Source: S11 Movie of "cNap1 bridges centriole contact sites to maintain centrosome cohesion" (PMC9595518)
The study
The author studies cNap1 (CEP250), a protein found at the proximal end of centrioles, in cultured human cells. Live imaging, expansion microscopy and measurements of material properties are used to ask what cNap1 does there. As one test, cNap1 is artificially targeted to organelles where it is not normally reported: lysosomes, the Golgi and mitochondria.

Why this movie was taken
It belongs to the targeting test. A living U2OS cell expresses mito-cNap1, which is cNap1 fused to the red fluorescent protein mScarlet-I and to a mitochondrial targeting sequence from COX8, after transient transfection (constructs were generally imaged about 18 h later). Red is mito-cNap1, yellow is MitoTracker (mitochondria), blue is Hoechst 33342 (DNA, nuclei). It is a single panel, one Airyscan confocal z-slice, with frames 2 s apart. Scale bar 3 µm. No clock is printed. A separate movie shows an untransfected cell for comparison.

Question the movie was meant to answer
How are mitochondria arranged, and how do they move, over seconds to minutes in a cell expressing mitochondria-targeted cNap1?

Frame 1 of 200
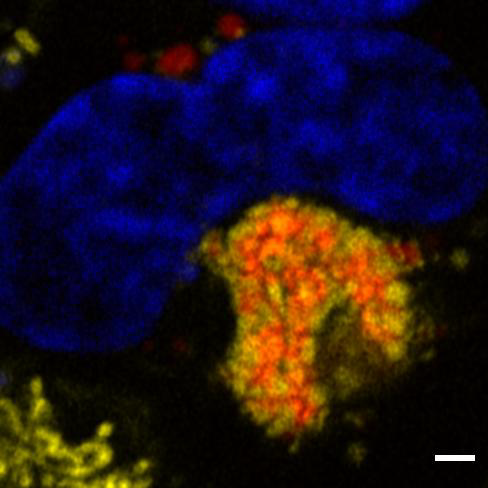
Mitochondria in a healthy U2OS cell normally form tubules spread through the cytoplasm, carried along microtubules by kinesin and dynein and remodelled by fusion and fission. cNap1 is a large coiled-coil protein that, at centrioles, helps hold the pair together. Here it is sent to mitochondria to ask whether it can impose cohesion on an organelle it does not normally occupy.

In the expressing cell, the mitochondria in this slice are already gathered into one compact mass, roughly 15 to 20 µm across, seated in a deep concavity of the nucleus, with only a few small MitoTracker-positive bodies outside it. A cleft on the side away from the nucleus still holds weak signal of both markers, so the mass probably continues there above or below the section. Mito-cNap1 fills patches throughout the mass, interleaved with MitoTracker-rich regions that dominate its edge. That fits cNap1 acting as glue between mitochondria. A COX8 sequence directs proteins to the matrix, but overexpressed COX8 fusions can overload import and leave protein in the cytosol (PMC11482626), so some cNap1 could remain outside; this is a guess here. Collapse from overexpression stress remains possible. A few mito-cNap1 bodies near the nucleus carry little MitoTracker, and are probably protein assemblies off the mitochondria.

Mitochondria with no detectable mito-cNap1, probably in an untransfected neighbour, keep separate, curved tubules, so the dye and imaging alone do not explain the clumping. Whether the mass is rigid, fluid or still exchanging members needs the coming frames.

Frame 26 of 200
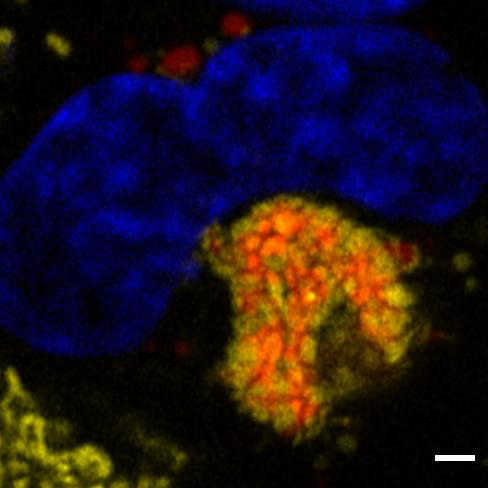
Over these 50 seconds the mitochondria in the expressing cell behave as one cohesive body. The mass keeps its outline, its cleft and its seat against the nucleus, and most mito-cNap1 patches keep the same neighbours. Its members shift only slightly, and no mitochondrion visibly leaves or joins. A fluid cluster should have mixed its contents or rounded up more, so the contacts look long-lived and closer to solid on this time scale. Cross-linking by cNap1 coiled coils could explain this, though dense crowding or lost motor transport would also hold mitochondria in place.

One small object is not held. An intense MitoTracker-rich dot within a rounded mito-cNap1 patch, about 2 µm across, beside the apex of the cleft appears and vanishes repeatedly from 2 s onward, and shifts by up to roughly 0.8 µm. It is probably a small mitochondrion or fragment loose in a pocket and moving in and out of the section, so the mass is not rigid everywhere.

The mitochondria without mito-cNap1, in the probable neighbour, are far livelier: their tubules bend into loops, withdraw, and by the end send up a new pointed projection. Some of this may be tubules crossing the thin optical section, but motor pulling and network remodelling probably continue there. Small MitoTracker-positive bodies just outside the mass also change position, so the surrounding cytoplasm is not frozen.

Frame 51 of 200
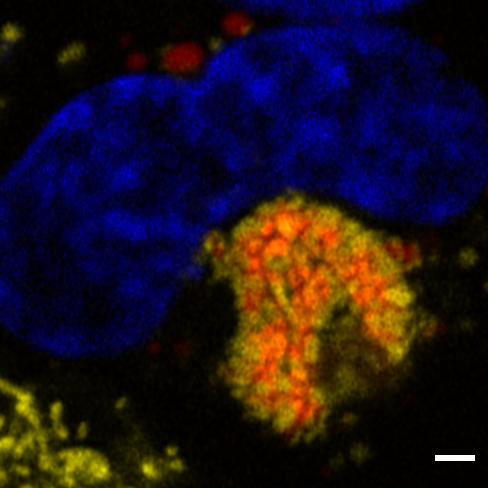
The mito-cNap1 mass still holds together after about 100 seconds. Its cleft, its seat against the nucleus and individual landmarks persist, including a slim MitoTracker-rich strand running through its interior between the same mito-cNap1 patches. Apart from the flickering dot beside the cleft, which still comes and goes within its pocket, members jostle by a fraction of their width without trading places, and none clearly detaches. This strengthens the case for long-lived contacts, though it still cannot separate cNap1 cross-linking from tight packing.

Mitochondria without mito-cNap1 in the probable neighbour reorganise within the same 50 seconds. Their pointed projection broadens into a loop within about 16 seconds, then gives way to other shapes. In the second half, several short rods and dots appear separate from the network edge. Fission could produce them, but a faint haze lay nearby beforehand and no tubule is seen to split, so mitochondria moving into the optical section are at least as likely. Either way, these organelles remain free to move independently, which those in the mass do not.

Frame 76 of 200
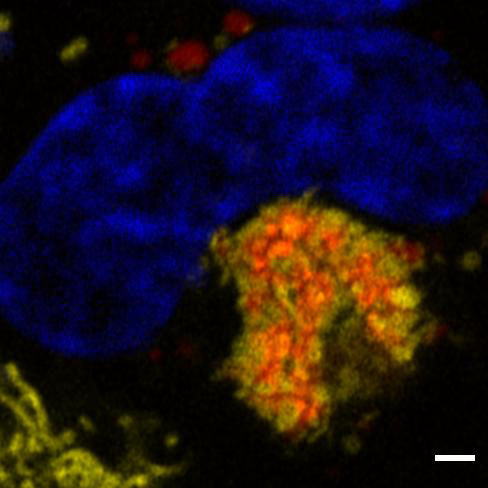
The mito-cNap1 mass still acts as one body at about 150 seconds, but its surface is looser than its interior. Fine MitoTracker-positive ends fray from the margin, including a short spike facing the nucleus that becomes clear late in the interval. These are probably mitochondria anchored inside the mass with free outer tips; none is seen to leave. Inside, the main mito-cNap1 patches, the cleft and the slim MitoTracker-rich strand all keep their places. The dot beside the cleft shows only a few times, still inside its patch, so its freedom remains local. The mass, nuclear edge and nearby mito-cNap1 bodies all shift slightly the same way, so that displacement is drift rather than transport of the cluster.

In the probable neighbour, mitochondria straighten into long, nearly parallel tubules. A thin tubule reaches outward from the network by about 125 seconds, then its visible part shortens by 2 to 3 µm by the end, through withdrawal or by leaving the section. One short rod turns and draws up to the network edge, which could precede fusion, but no merger is resolved. Its independent travel contrasts with the held members of the mass.

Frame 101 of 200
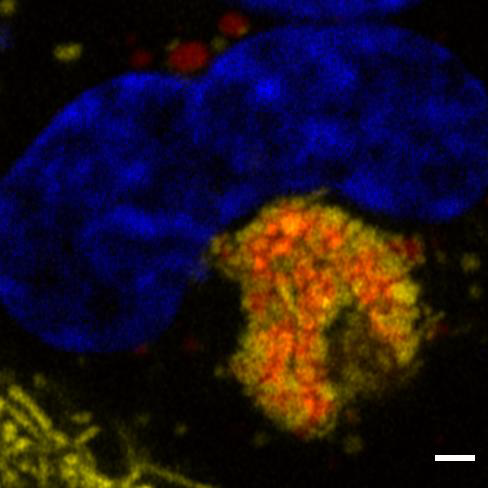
The mito-cNap1 mass remains cohesive after about 200 seconds, and its internal order is preserved: the slim MitoTracker-rich strand still runs between the same mito-cNap1 patches. The dot beside the cleft flashes about six times without leaving its pocket or disturbing the members around it. The spike facing the nucleus now lies flatter along the nuclear edge, supporting the idea of anchored mitochondria with free tips. A small mito-cNap1 body outside the mass moves about 1.4 µm and comes to lie against the nuclear edge while a nearby one barely shifts, so the cytoplasm still permits movement and the constraint is probably local to the cluster.

In the probable neighbour, a rod without mito-cNap1 approaches a tubule tip, appears joined to it as a hook near 192 seconds, then looks separate 8 seconds later. This could be transient contact or brief fusion, but neither is resolved. Another thin tubule lengthens by roughly 2 µm, mostly in the last 16 seconds, a pace compatible with motor pulling, though it may partly have swung into the section.

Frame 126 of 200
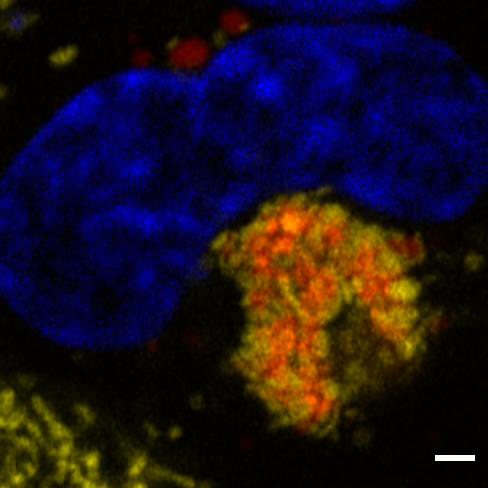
After about 250 seconds the mitochondria carrying mito-cNap1 are still held in the same arrangement. The slim MitoTracker-rich strand remains between its usual mito-cNap1 patches, and the cleft and nuclear seat persist. Apart from the dot beside the cleft, caught briefly near 202 and 212 seconds, only fine ends at the margin shift, and no member visibly leaves. Continued order despite this small jostling favours durable contacts over a fluid cluster, without proving that cNap1 itself forms them. The mito-cNap1 body at the nuclear edge wobbles along it by up to about 1 µm, probably confined or loosely tethered there rather than transported.

In the probable neighbour, the rod and tubule tip noted earlier look joined again within 8 seconds, bend as one hook, then sit against the network as a branch by 24 seconds. The piece shortens and appears separate by the end. Sustained joint movement makes fusion more plausible, but docking or a tilt out of the section would look similar. Nearby parallel tubules also lose their alignment, so remodelling continues there.

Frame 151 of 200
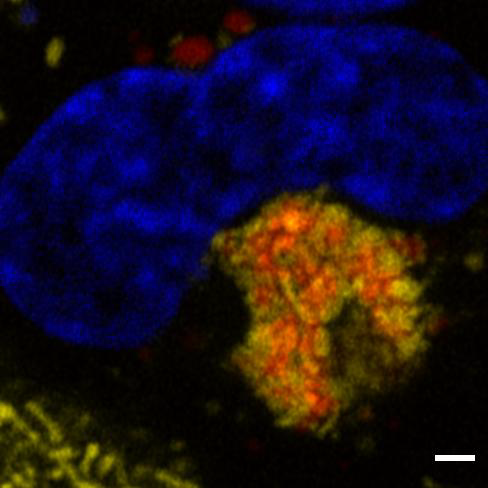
After about 300 seconds the mitochondria carrying mito-cNap1 are still locked in the same order, with the slim MitoTracker-rich strand between its usual mito-cNap1 patches and the cleft intact. The exception is again the MitoTracker-rich dot beside the apex of the cleft, which returns near 262 and 272 seconds and then in most frames from 280 to 292. Between consecutive frames it can move about 1 µm, yet it stays within the same rounded mito-cNap1 patch. This confined hopping fits one small mitochondrion or fragment loose in a pocket better than flares in two fixed members. Its neighbours do not rearrange, so the surrounding contacts hold.

Outside the mass, a lone MitoTracker-positive body beyond the nucleus turns from lying nearly flat to almost upright, and the mito-cNap1 body keeps wobbling within about 1 µm of the nuclear edge, which fits loose tethering at most.

In the probable neighbour, the looped tubules rearrange, and by about 288 seconds two short parallel tubules stand at the network edge and persist.

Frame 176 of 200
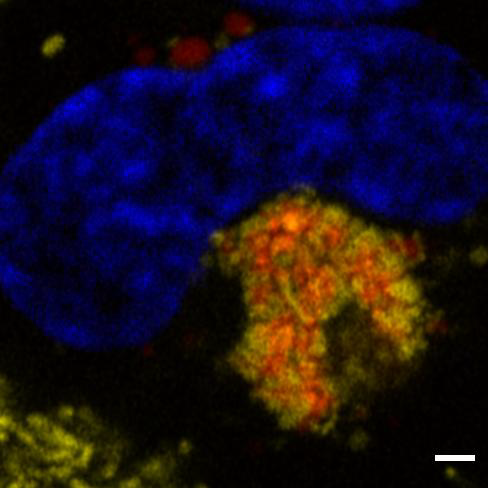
The mitochondria carrying mito-cNap1 remain one cohesive body at about 350 seconds: the cleft, nuclear seat and main mito-cNap1 patches keep their order. The slim MitoTracker-rich strand keeps the same gentle curve and the same neighbours, which fits contacts that hold its whole length.

The MitoTracker-rich dot beside the cleft apex has its longest showing, in nearly every frame from about 320 to 342 seconds. It rests for some 6 seconds on one side of its mito-cNap1 patch, jumps roughly 1 µm within 2 seconds, then rests for about 10 seconds on the side nearer the cleft before vanishing. A change of membrane potential in a fixed mitochondrion would not move the spot, so a small body loose in a confined pocket is more likely, disappearing when it leaves the section. Local fluidity is therefore possible inside an otherwise held mass.

The lone MitoTracker-positive body beyond the nucleus tips nearly flat, then partly upright again, which looks like local tumbling rather than directed transport.

In the probable neighbour, the two long edge tubules become a denser band with rounded ends, and the short upright tubules lose their form. Bending, retraction or tilting out of the section could do this; no fission is resolved.

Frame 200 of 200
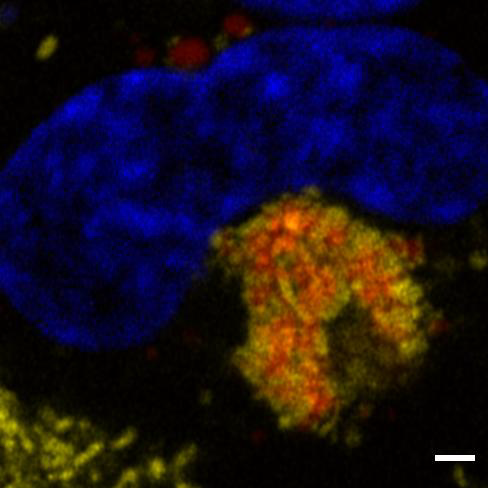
The mitochondria carrying mito-cNap1 finish, at about 398 seconds, much as they began: one body seated against the nucleus. The MitoTracker-rich strand keeps the same mito-cNap1 neighbours, and a curled end at the tip of the mass away from the nucleus stays attached. The loose dot beside the cleft shows again only near 374 and 378 seconds, inside the same patch. Retained order across more than six minutes fits a cohesive, solid-like network that still flexes slightly at its margin and leaves at least one small pocket mobile. Cross-linking by cNap1 remains the likeliest glue, but crowding or lost motor transport is not excluded.

In the probable neighbour, the dense band opens into separate-looking rods. Two tubule tips stand out from the network by about 374 seconds; the outer one looks longer by 382, then swings from nearly upright to oblique by the end. Motor pulling or microtubule movement could do this, though movement into the section probably contributes.

A small MitoTracker-positive body emerges between that network and the mass only at the end, probably from another focal plane; it is not seen leaving the mass.

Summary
Mitochondria normally form tubules that motors carry along microtubules and that fusion and fission remodel. In the cell expressing mito-cNap1 they were already packed, at 0 s, into one mass about 15 to 20 µm across, seated in a concavity of the nucleus. Mito-cNap1 occupied patches through the mass, while MitoTracker-rich material dominated its edge. From 0 to 398 s the mass kept its cleft, its nuclear seat and the order of its main patches, and an internal MitoTracker-rich strand stayed visible with the same neighbours. After correction for drift, the MitoTracker pattern of the mass still correlated with itself at about 0.7 after 100 s and 0.56 after 398 s. Fine marginal ends moved, and one small MitoTracker-rich dot hopped within a pocket beside the cleft, but no member was seen to leave or join. Mitochondria without detectable mito-cNap1, probably in a neighbouring cell, looped, aligned, extended and regrouped, and their pattern lost all correlation within 100 s. The mass therefore behaves like a slightly flexible solid with at least one mobile pocket. cNap1 cross-linking is the likeliest cause, but crowding, lost transport or expression stress could contribute.

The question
In this cell, mitochondria are gathered into one compact cluster beside the nucleus, with a few small bodies outside. Apart from the one dot, they jostle by a fraction of their width and flex at the margin, but keep their neighbours for more than six minutes. The movie answers the descriptive question clearly for one cell and one optical section. Frame 1 shows the arrangement, and frames 51, 101, 151 and 200 show its persistence beside a changing network without mito-cNap1. In the companion movie of an untransfected cell, mitochondria are spread out and their pattern correlation falls to about 0.3 by 100 s and 0.1 by 398 s, so the stillness is not usual here. The movie answers only partly whether cNap1 causes this: clustering preceded filming, neither comparison carries a targeted protein without cNap1, and movement out of the section is unseen. Tethering alone can do it: a mitofusin variant that stably tethers mitochondria also packs them into perinuclear clusters (PMC9568670). Slower exchange is not excluded.

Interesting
The nucleus curves around the cluster throughout. A stiff mass may indent it, or mitochondria may have gathered in an existing hollow; this nucleus is also large and lobed, with another abutting it, so its shape may have another origin. Confidence in the fit is high, but in the cause low. Filming from the start of expression, and comparing nuclear shape with COX8-mScarlet-I alone, would test this.

Mito-cNap1 is patchy, and rounded mito-cNap1 bodies with little MitoTracker persist near the nucleus. They may be off-target assemblies, since overloaded import can leave COX8-targeted proteins in the cytosol (PMC11482626) and cNap1 without a mitochondrial tag forms rounded cytoplasmic bodies in a companion movie. They may instead be mitochondria with low membrane potential, since many MitoTracker dyes depend on it. Confidence in the mismatch is high, but in its identity low. Outer-membrane and matrix markers, with electron microscopy, would distinguish these and show where cNap1 sits.

A MitoTracker-rich dot beside the cleft apex came and went from 2 to 378 s, most persistently from 320 to 342 s. It never left one rounded mito-cNap1 patch, yet moved up to about 1 µm in 2 s. A small mitochondrion or fragment may be loose in a fluid-filled pocket or inside a swollen member, passing in and out of the section. Confidence in the confined movement is high, but in the identity low. Fast volumetric imaging with TMRM and a potential-independent marker, followed by electron microscopy of the same site, would test this.

